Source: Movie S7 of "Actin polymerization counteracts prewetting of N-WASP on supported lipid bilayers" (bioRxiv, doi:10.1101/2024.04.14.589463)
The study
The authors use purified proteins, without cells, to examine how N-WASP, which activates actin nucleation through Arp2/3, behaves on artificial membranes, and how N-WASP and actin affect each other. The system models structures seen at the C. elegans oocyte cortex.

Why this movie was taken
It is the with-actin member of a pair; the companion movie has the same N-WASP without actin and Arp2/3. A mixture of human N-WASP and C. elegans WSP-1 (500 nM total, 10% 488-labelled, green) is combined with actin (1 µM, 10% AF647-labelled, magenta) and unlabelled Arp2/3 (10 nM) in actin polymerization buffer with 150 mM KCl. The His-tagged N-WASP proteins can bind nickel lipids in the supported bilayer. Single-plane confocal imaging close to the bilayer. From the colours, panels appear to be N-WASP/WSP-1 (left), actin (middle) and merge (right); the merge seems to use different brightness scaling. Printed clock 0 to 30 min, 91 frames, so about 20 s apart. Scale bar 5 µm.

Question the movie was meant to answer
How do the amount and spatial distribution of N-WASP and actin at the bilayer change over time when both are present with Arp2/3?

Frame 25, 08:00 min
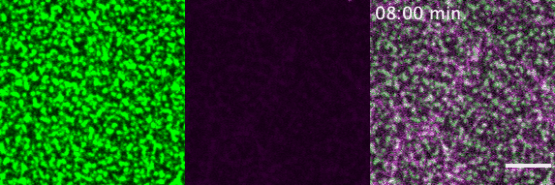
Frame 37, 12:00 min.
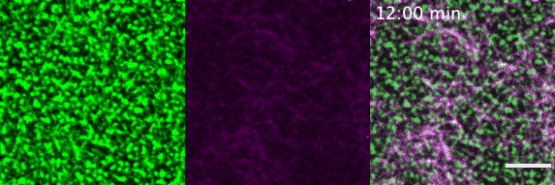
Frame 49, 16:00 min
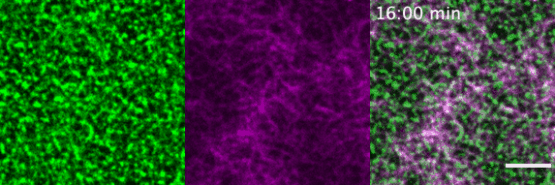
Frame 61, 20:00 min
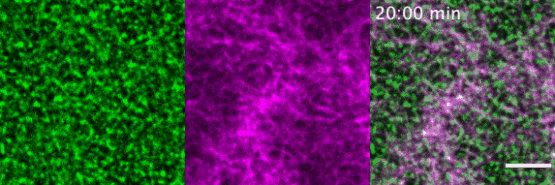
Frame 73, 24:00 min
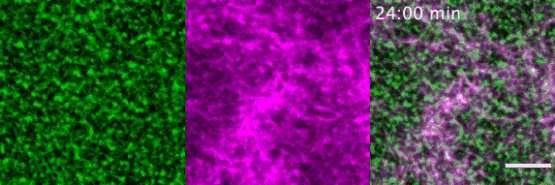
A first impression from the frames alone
N-WASP loses compact clustering and becomes strand-like where actin thickens, while discrete clusters persist in actin-poor patches. Frames show actin first matching N-WASP clusters (best around 9 min). Fibres then cross the gaps, and N-WASP under dense actin turns into fine strands and haze. In actin-sparse areas compact clusters with clear gaps remain. Both states share one bilayer at one time, so bleaching alone cannot explain the difference. Inference: filaments compete with N-WASP self-association by offering side-binding sites, so the product of the clusters remodels them. Haze or blur from overlying actin-bound N-WASP could contribute.

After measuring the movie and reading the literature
Under dense actin, gaps between N-WASP clusters fill
Where actin grows densest in this one membrane field, N-WASP clusters stand out less, mainly because the spaces between them carry more N-WASP signal; from 9 to 24 minutes as many clusters faded under dense actin (35 of 63) as under sparse actin (35 of 63).

N-WASP condenses into clusters on the bilayer, actin appears in them, and fibres then cross the gaps. The first reader saw N-WASP under thick actin become strands and haze while compact clusters survived elsewhere, and inferred that filaments strip N-WASP from clusters. No perturbation or z-data for this mixture is available, so that cause cannot be tested here.

The regional difference is real: relative contrast is lower where actin ends up dense, including after matching for N-WASP amount (partial rho -0.49, p 0.002 at f73). Yet lasting cluster loss is not greater there. From 9 to 24 min, 35 of 63 clusters in actin-rich and 35 of 63 in actin-poor surroundings lost over half their contrast, and amplitude fell 37.5% and 37.0%. At 24 min the bright level is equal and the gap floor higher under dense actin. N-WASP follows actin within former gaps in both zones. Strand shape is greater under dense actin at f61 only (p 0.024; 0.14 at f73).

I favour N-WASP associated with the actin network filling the gaps, in or above the plane, over field-wide fading that may include bleaching. Several results speak against this being the whole story. The matched contrast deficit is already present at 8 min, before dense actin. Before f47 amplitude fell slightly in rich zones while it rose in poor ones (difference 7.7 points, interval 1.5 to 13.8), which fits early restraint of clusters by actin, although green is clipped in part of that window. The gap difference also fails to grow with actin. In actin-free Movie S6 contrast likewise falls with N-WASP amount, though amount alone does not explain the deficit here. Movie S4 shows more of the expected local loss, at about two null standard deviations in one interval.

The phenomenon is in the source. Fig. S5 is about actin changing condensate shape, with fibrous N-WASP, as in Fig. 3f. Fig. S15a claims disassembly under actin and growth without visible actin, although the panel it credits to Movie S7 looks like Movie S4. Fig. S16 plots the correlation rising and falling, and the Discussion proposes competing filament surfaces.

What is left is a narrow, one-field measurement: by 24 min, denser actin marks fuller gaps, not more lost clusters. Raw stacks, z-sections or TIRF and replicate fields are needed.

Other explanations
1) Filaments locally remodel or restrain clusters (0.25). For: smaller contrast growth in rich zones before f47, amount-matched deficit, anisotropy at f61 (all); S4 tendency; fibrous N-WASP in Figs 3f and S5. Against: 35/63 and 35/63 clusters halved, and slightly smaller amplitude loss in rich zones f47-73; clusters near rising actin do slightly better late (f51-86 rho 0.23, null sd 0.07). A matched deficit in sd is also expected if a constant is added to the local mean, so it does not separate this from gap filling (inference).
2) Pre-existing bilayer or N-WASP patchiness (0.2). For: deficit at f25; same amount/contrast relation in actin-free S6. Against: N-WASP amount alone does not remove it, and the raw deficit deepens after f25 (p 0.002 at f41, 0.016 at f73). Other patchiness stays open.
3) Leak, defocus, drift or display as main cause (0.05). The floor difference does not track actin; defocus should lower the bright level; drift is about 0.3 px. Clipping makes the early amplitude difference uncertain.

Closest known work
Nearest opened: PMC11648614 (PNAS version; passages). Same: actin reverses N-WASP prewetting in this assay. Left as new: only the within-field counts and gap-floor measurement, one field. Not opened, title and abstract opening only: PMC9361016 (nephrin clusters and actin on bilayers; adaptor-driven), PMC3762362 and PMC3762189 (WASP/N-WASP release during branching; no condensates). Search 33 listed no paper whose title or opening tests N-WASP side-binding with condensates.

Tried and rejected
Gradient coherence shows no rich/poor difference (0.325/0.316 at f73). Fine-scale fraction is lower, not higher, under actin (0.51/0.55). First ridge script failed, rewritten. In the positive control, shape measures respond only modestly while persistence falls from 0.99 to 0.47, so shape nulls are weak. My earlier view that N-WASP amount could explain the deficit was rejected by the matched test. Dye leak as main cause rejected.

